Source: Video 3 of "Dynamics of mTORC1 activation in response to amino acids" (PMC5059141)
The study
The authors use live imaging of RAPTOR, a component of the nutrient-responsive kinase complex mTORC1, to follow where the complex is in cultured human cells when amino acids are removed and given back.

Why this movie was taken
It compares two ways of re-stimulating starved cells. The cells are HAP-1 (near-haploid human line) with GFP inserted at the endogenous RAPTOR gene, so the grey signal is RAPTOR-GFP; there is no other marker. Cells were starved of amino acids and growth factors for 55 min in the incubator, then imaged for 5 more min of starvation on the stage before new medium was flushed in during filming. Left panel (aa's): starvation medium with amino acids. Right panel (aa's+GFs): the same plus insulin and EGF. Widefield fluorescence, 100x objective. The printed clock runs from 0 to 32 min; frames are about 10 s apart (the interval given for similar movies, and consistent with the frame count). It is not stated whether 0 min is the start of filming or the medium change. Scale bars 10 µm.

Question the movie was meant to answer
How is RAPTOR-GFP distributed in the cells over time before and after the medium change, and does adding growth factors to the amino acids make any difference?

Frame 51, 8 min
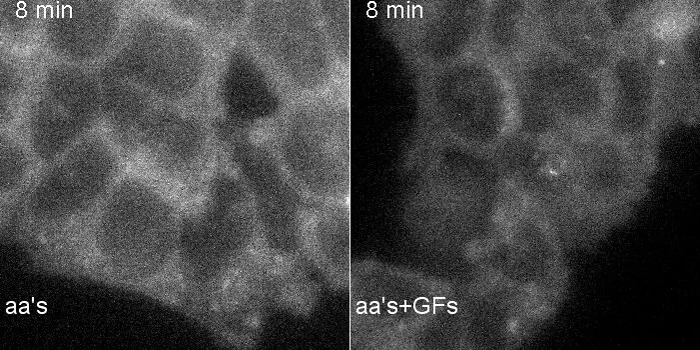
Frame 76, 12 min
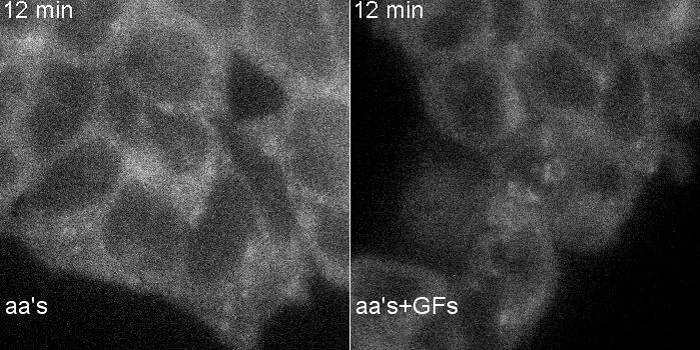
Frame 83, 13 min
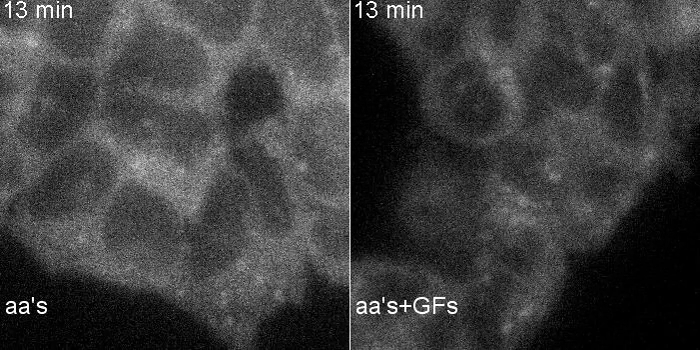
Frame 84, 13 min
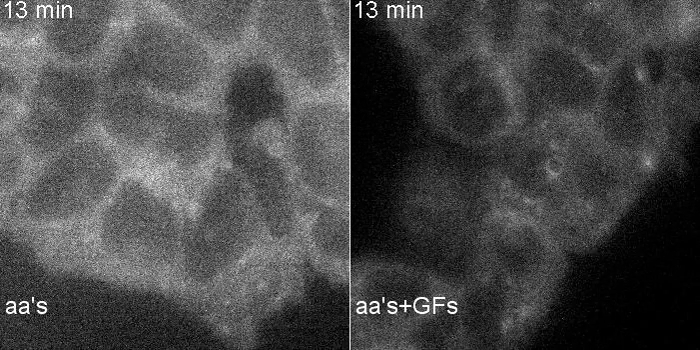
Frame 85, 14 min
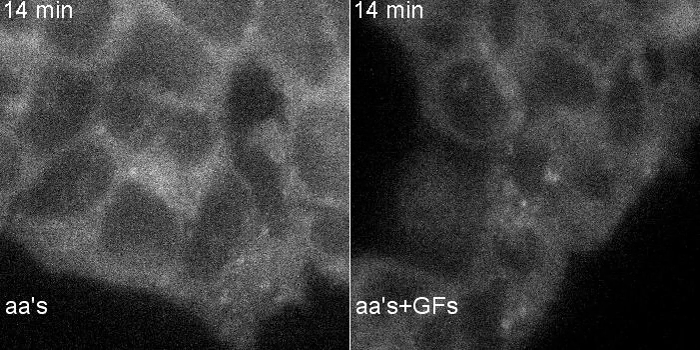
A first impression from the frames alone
RAPTOR docking is a transient wave that relaxes to a lower plateau. Frames show: the RAPTOR-GFP haze is smooth until about 6.5 min, puncta are strongest near 9-11 min, and then they weaken while some persist. This happens in both panels, although the amino acids presumably stay in the medium. Established: active Rags bind RAPTOR on lysosomes. Inference: the cells overshoot and then lower the Rag signal as lysosomal or cytosolic amino acid pools refill, or active mTORC1 leaves the lysosome. The stated purpose of the movie does not predict decay without withdrawal. Bleaching and focus drift contribute, but haze dimming alone does not account for the early fall in punctate contrast.

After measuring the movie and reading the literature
MTORC1 visits lysosomes briefly after amino-acid refeeding
After starved cells get amino acids back, the growth-controlling complex mTORC1 gathers on lysosomes within minutes and then partly leaves again, which is the main published conclusion of this paper; in this particular movie, bleaching of the fluorescent tag makes the leaving hard to separate from simple fading.

When starved human cells are given amino acids again, the mTORC1 subunit RAPTOR gathers on lysosomes. The first reader saw this in Video 3 as a wave that relaxes to a lower level in both panels.

What went against it comes first. The cells lose about half their fluorescence. With noise matched across time, the punctate signal falls significantly by 16-20 min in 2 of 5 responding tiles with amino acids and 0 of 4 with growth factors as well; by 21-26 min in 2 of 5 and 2 of 4. In the growth-factor panel measures disagree: spot counts stay flat at 33-37 until frame 175, while strong spots and the bright tail decline. The rise and the 9-11 min peak are clear in both, but relaxation 'in both panels' is not established by this movie alone.

Other movies show that the relaxation is real. In Video 2, 17 of 17 amino-acid tiles rise and 13 of 17 later fall, leaving a median of a third of the rise; only 2 of 12 tiles pass in each of the starved and concanamycin panels. Counts are 0.3-0.6 of what dimming alone predicts. In Video 1, RAPTOR enrichment on LAMP2-marked lysosomes goes from 1.08 to 2.1 and back, unevenly, to 1.2-1.3 with nearly constant mean RAPTOR. In Video 4, where a leucine analogue is given, enrichment keeps rising from 1.06 to 1.22 although the signal bleaches by a quarter. Imaging therefore does not by itself pull RAPTOR off.

All of this is the paper's headline. Its abstract calls translocation transient. Fig 5B and 5D plot the rise and fall, 5D being the very comparison in this movie; Fig 4A plots lysosomal overlap; Fig 1C repeats it in fixed cells; Fig 6F shows the sustained analogue response. The idea that active mTORC1 leaves the lysosome is the authors' model.

What remains is small. 'Lower level' may be a better phrase than 'base line', since fixed cells at 20 min still show doubled overlap (0.45 against 0.21, Fig 4B). I found no bleaching correction described, so late puncta counts probably overstate the fall (inference). The cause of the relaxation, whether feedback, amino-acid pools or release of active complex, is untested in this movie. A longer stay with growth factors cannot be claimed from 4 against 5 tiles, and Fig 5D speaks against it. Verdict: real in these cells, already in the source paper, low interest.

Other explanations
1. Bleaching plus noise only. For: signal halves; aa's+GFs tiles show no significant mid fall (0 of 4). Against: Video 2 aa's (13 of 17 tiles), Video 1 ratio, Video 4 rising while bleaching, fixed cells. 0.07 as the whole explanation in general; about 0.5 as the main cause of the late fading seen in Video 3.
2. Focus drift or lysosomes leaving the plane. For: widefield, moving cells, flickering spots, one tile rising again, LAMP2 mask area falling in Video 1. Against: LAMP2 spots stay visible, and the paper's population curves (Fig 5B: 137 cells; 5D: 59 and 77) fall smoothly. 0.05 as whole explanation; contributes to scatter.
3. Light damage causing release. Against: Video 4 and Fig 6F sustained; fixed cells also transient. Different ligand in Video 4, so not fully excluded. 0.03.
4. Medium-flush artefact. Against: the starved panel shows no wave (2 of 12 tiles pass; Fig 5B). 0.01.
5. Among mechanisms (not measured): active mTORC1 leaving by kinase or Rag feedback, or fading amino-acid signal. PMC9649702 reports more lysosomal Raptor on rapamycin or torin in TSC2-null renal cells, which fits feedback but in another setting. The sustained analogue response fits amino-acid supply. I do not choose firmly (about 0.5 and 0.35).

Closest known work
PMC5059141 (opened): the source; same cells, same movie, same transient wave and the same idea that active mTORC1 leaves. Left as new: only a check that dimming does not explain the fall in Video 2, and wording ('lower level' rather than 'base line').
PMC11567901 (opened, passages): a research paper whose Discussion calls mTORC1 relocalisation on amino-acid resupply 'seemingly transient, dynamic', citing this paper and Lawrence 2018; its own work concerns lysosomal versus non-lysosomal activity.
PMC9649702 (opened, passages): mTORC1 negative feedback; lysosomal Raptor rises on mTOR inhibition in TSC2-null cells; no minute-scale live imaging in the passages read.
PMC6279252 (Lawrence 2018): tried, not in the open collection, not read.
PMC3908400, PMC9481461: search openings only.

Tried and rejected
Raw relative contrast and raw relative spot counts rise with bleaching noise and hide decay. Adjacent-frame covariance and third moment, and whole-panel noise-matched spots in Video 3, were dominated by nuclear and colony edges. A check returned no output; rerun as a check. Dimming-only test repeated at three thresholds: late counts at the highest threshold are near zero, so ratios are meaningless. The earlier statement that dimming fully accounts for the aa's+GFs panel was too strong and is withdrawn. Tile test calibrated on negatives: 2 of 12 starved and 2 of 12 concanamycin tiles pass, so a few 'responding' Video 3 tiles could be false.

